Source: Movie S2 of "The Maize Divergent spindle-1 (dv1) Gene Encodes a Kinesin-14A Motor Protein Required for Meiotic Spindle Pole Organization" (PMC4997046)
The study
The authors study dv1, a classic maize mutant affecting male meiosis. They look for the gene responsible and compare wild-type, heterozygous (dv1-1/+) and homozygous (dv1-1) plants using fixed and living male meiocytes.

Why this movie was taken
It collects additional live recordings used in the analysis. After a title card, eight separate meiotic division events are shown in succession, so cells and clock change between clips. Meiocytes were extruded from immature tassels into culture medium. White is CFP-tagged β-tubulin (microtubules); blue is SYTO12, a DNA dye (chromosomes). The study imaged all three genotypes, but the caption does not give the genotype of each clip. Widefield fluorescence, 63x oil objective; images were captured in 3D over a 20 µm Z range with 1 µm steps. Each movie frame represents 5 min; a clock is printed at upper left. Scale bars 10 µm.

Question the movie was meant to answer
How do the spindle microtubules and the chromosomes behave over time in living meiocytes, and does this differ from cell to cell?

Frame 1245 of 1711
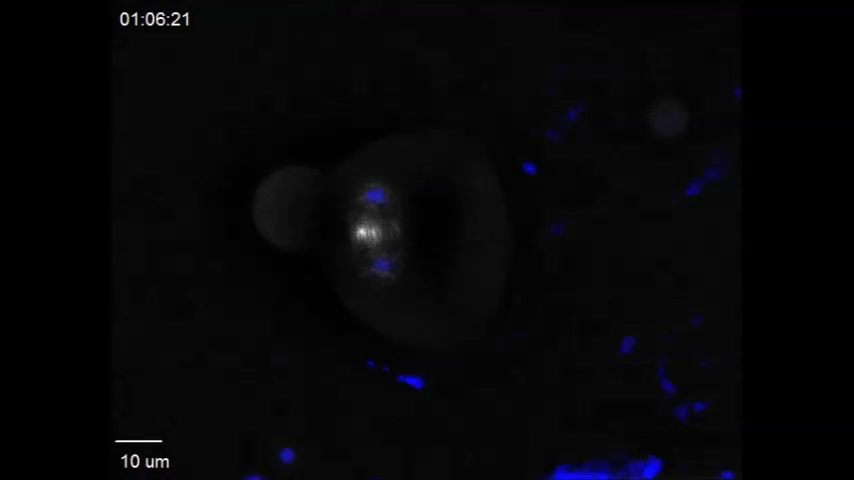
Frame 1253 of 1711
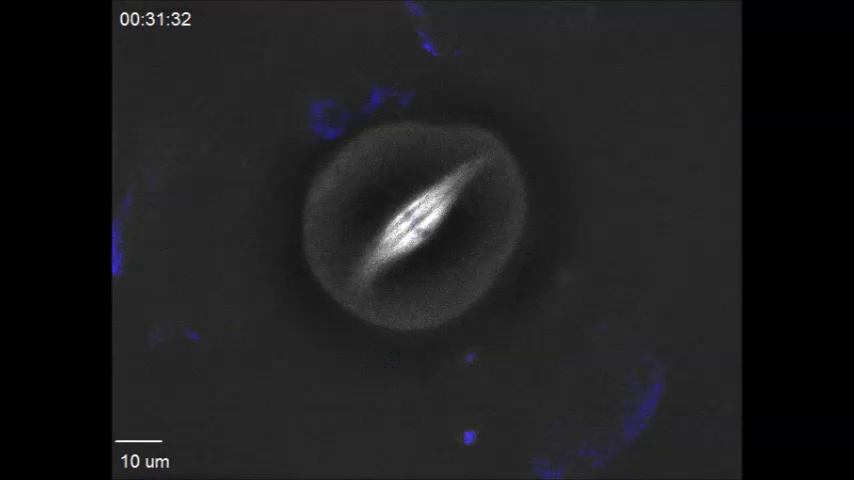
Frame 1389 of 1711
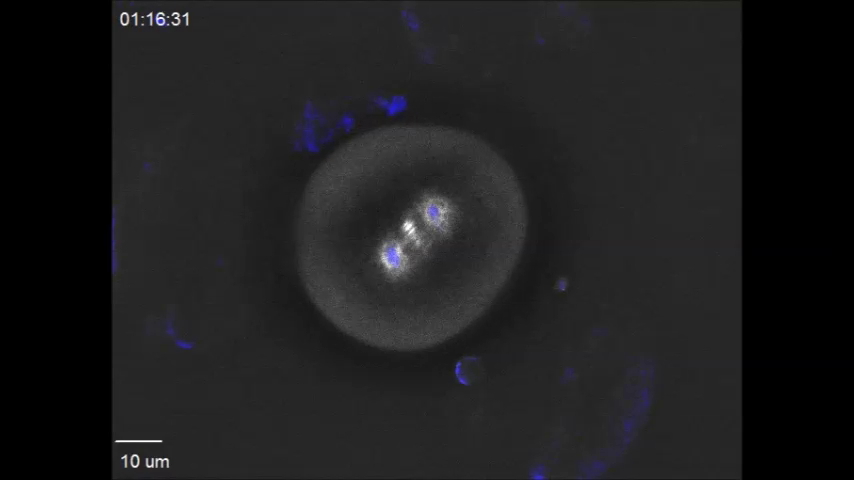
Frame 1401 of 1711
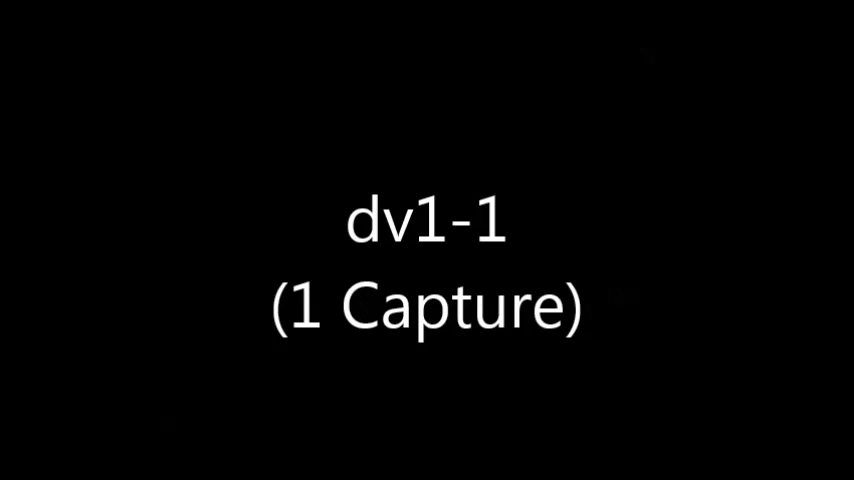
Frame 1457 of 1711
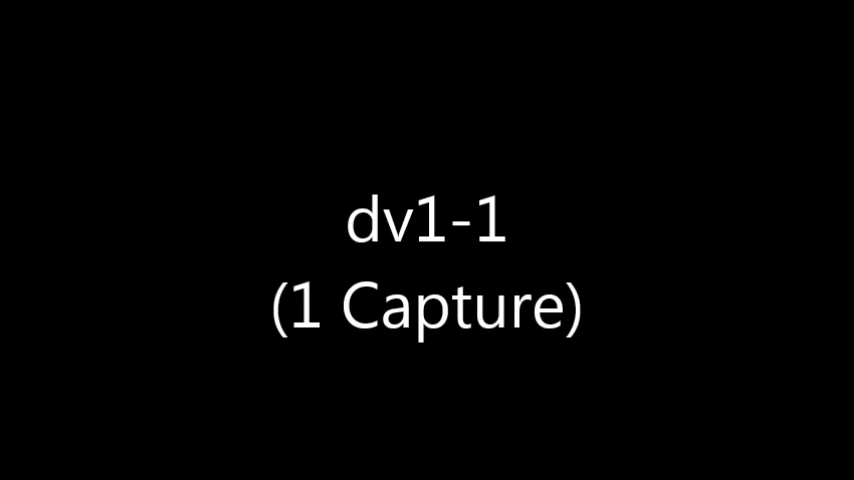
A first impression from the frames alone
Chromosome sets overshoot in anaphase and then fall back toward each other as the long interzonal bundles disappear. The CFP-tubulin caps around the two sets are far apart and joined by stretched bundles at 1:01. By 1:16 the bundles and polar tails are gone and the compact SYTO12 sets lie clearly closer together. The notes measure retreats of about 4-5 µm in four cells and under 2 µm in the two wild-type cells. Anaphase is usually thought of as one-way, so a repeated retreat suggests the interzone props the sets apart under compression, or that a later midzone or perinuclear force draws them in. All four cells had spindles spanning most of the cell, so spindle length may predict the retreat better than genotype does. Tilt of the axis could produce part of it.

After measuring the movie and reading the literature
Separated chromosome sets retreat, then part again
In six of eight filmed divisions of maize pollen mother cells carrying a faulty spindle-motor gene, the two chromosome sets moved apart and then slid 3.5-9 µm back toward each other while the spindle was being replaced by the cell-dividing scaffold; in the three filmed long enough they then parted again, and the cause is untested.

Three limits come first. The movies give only 2D distances, so the decisive 3D test cannot be run. Only two wild-type anaphases are long enough to compare. Nothing here perturbs the spindle, so cause is untested.

Within those limits the observation holds. In the fifth heterozygote the DNA is hidden at frame 1348, with tubulin caps about 17 µm apart; the DNA sets are then 17.2, 14.6 and 13.7 µm apart. Retreats of 3.5-8.8 µm occur in 6 of 8 anaphases carrying dv1-1: heterozygotes 2, 4 and 5, the larger dv1-1 cell, and both mutant-allele anaphases in Movie S1. Heterozygote 1 shows no clear retreat and heterozygote 3 is out of focus. Wild type gives 0 of 2, with dips of 1.5 µm and none. That difference could be chance (p = 0.13). Tracking scatter is mostly below 0.3 µm.

The three retreating cells filmed longest then part again, to 24.8-29.1 µm, while the phragmoplast widens. Wild-type sets also separate during that phase, so only the retreat is unusual.

Shrinkage does not explain it: in five of six retreats both sets move away from the cell edge while the cell axis is steady or longer; heterozygote 4 is mostly one-sided with a slightly shorter axis. Tilt would need 10-19 µm of hidden depth, which I judge unlikely but cannot exclude.

On mechanism the first reader is half right. Bundles beside the sets fade around the retreat in 5 of 6 cells, and the non-retreating S1 wild type keeps them. Yet tubulin at the midpoint rises during retreat in 5 of 6 cells as the phragmoplast begins. Release of a strut and inward pulling both remain possible; rising midpoint tubulin alone is not enough, because it also rises in the S1 wild type without retreat.

The claim that spindle length predicts retreat is not supported (Spearman about 0.3, n = 9), although the measure failed on one cell and misses tails. My own idea of a fixed spacing near 15 µm did not survive: minima tend to rise with peaks (r = 0.72).

The source paper plots outward distance only (Fig 4G), and its Fig 4D,E stills stop before most of the retreat; Figs 2 and 3 show fixed cells. PMC9031645 reports quick spindle collapse at this stage in wild-type maize, measured on tubulin. What remains new is that the chromosome sets come back and later re-separate. Nannas 2016, from the same system, and older plant cytology were not read, so novelty is provisional.

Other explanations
Inward pull by nascent phragmoplast or perinuclear microtubules: 30%. For: midpoint tubulin rises in 5 of 6 retreats. Against: it also rises in the S1 wild type (776 to 1648) while the sets separate.
Axis tilt in a 2D display: 12% as main cause. It needs 10-19 µm of hidden depth, nearly the whole z range for S1 dv1-1, and reversal in three cells. Spots stay compact. Display type (plane or projection) is unstated; 1-2 µm could be tilt.
Cell shrinkage, drift, scale: under 3%, though HET4's axis does fall 1.9 µm.
Centroid or masking error: 5%; tubulin caps move too.
Culture or imaging stress: 10-15%, untested; authors say cells rarely continue through anaphase under observation.
Longer spindle predicts retreat: not supported; Spearman 0.28-0.30, p over 0.4, n = 9. This length measure failed on the dv1-1 cell (20 µm versus 40) and misses curved tails, so it does not exclude a link. HET1, the longest (36-44), shows no clear retreat; bright bodies overlap between genotypes.
Genotype as cause: not shown (6 of 8 versus 0 of 2, p = 0.13).
Return to a fixed spacing: withdrawn as a claim. Minima are tighter than peaks (CV 0.08 versus 0.15) but tend to rise with peaks (r = 0.72, p = 0.07, n = 7); the r = 0.92 of peak with retreat is partly arithmetic.

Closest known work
Nearest opened: PMC9031645, wild-type maize meiosis with the same dyes: slow spindle shortening (0.45 µm/min) then quick collapse (4.3 µm/min) once chromosomes reach the poles, then phragmoplast growth at 0.85 µm/min. Same: stage and timing of microtubule collapse. Left as new: chromosome sets themselves come back together and later re-separate; that paper reports the longest tubulin chord, not set-to-set distance, in the passages read.
Nannas et al. 2016, known only as cited in PMC6559805: maize meiotic anaphase in the same system; NOT read and may contain this.
PMC6559805 (part read): Arabidopsis live meiosis, no such measure in the passages read.
PMC5192431 (part read): anaphase B review; plant spindles elongate; no fall-back in plants in the passages matched.
PMC9018073 (part read): fission yeast ase1-deleted spindles collapse when midzone overlap is lost; similar principle, different organism and a mutant failure.

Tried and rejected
Fixed spacing near 15 µm: dropped after a check. Spindle length as predictor: no correlation, measure imperfect. Genotype effect: not significant. WT2 ends in anaphase (13.9 µm) and cannot test retreat. Smaller dv1-1 neighbour and HET3 unreliable. Late WT1 points (304-364) not used beyond 17.0 because one set fades. A first midzone measure suggested bundle loss precedes retreat in HET5 and S1 dv1-1; the fuller measure shows midpoint tubulin rising in most retreats. One guessed PMC id was a wrong paper. Ten searches found no report of the retreat.

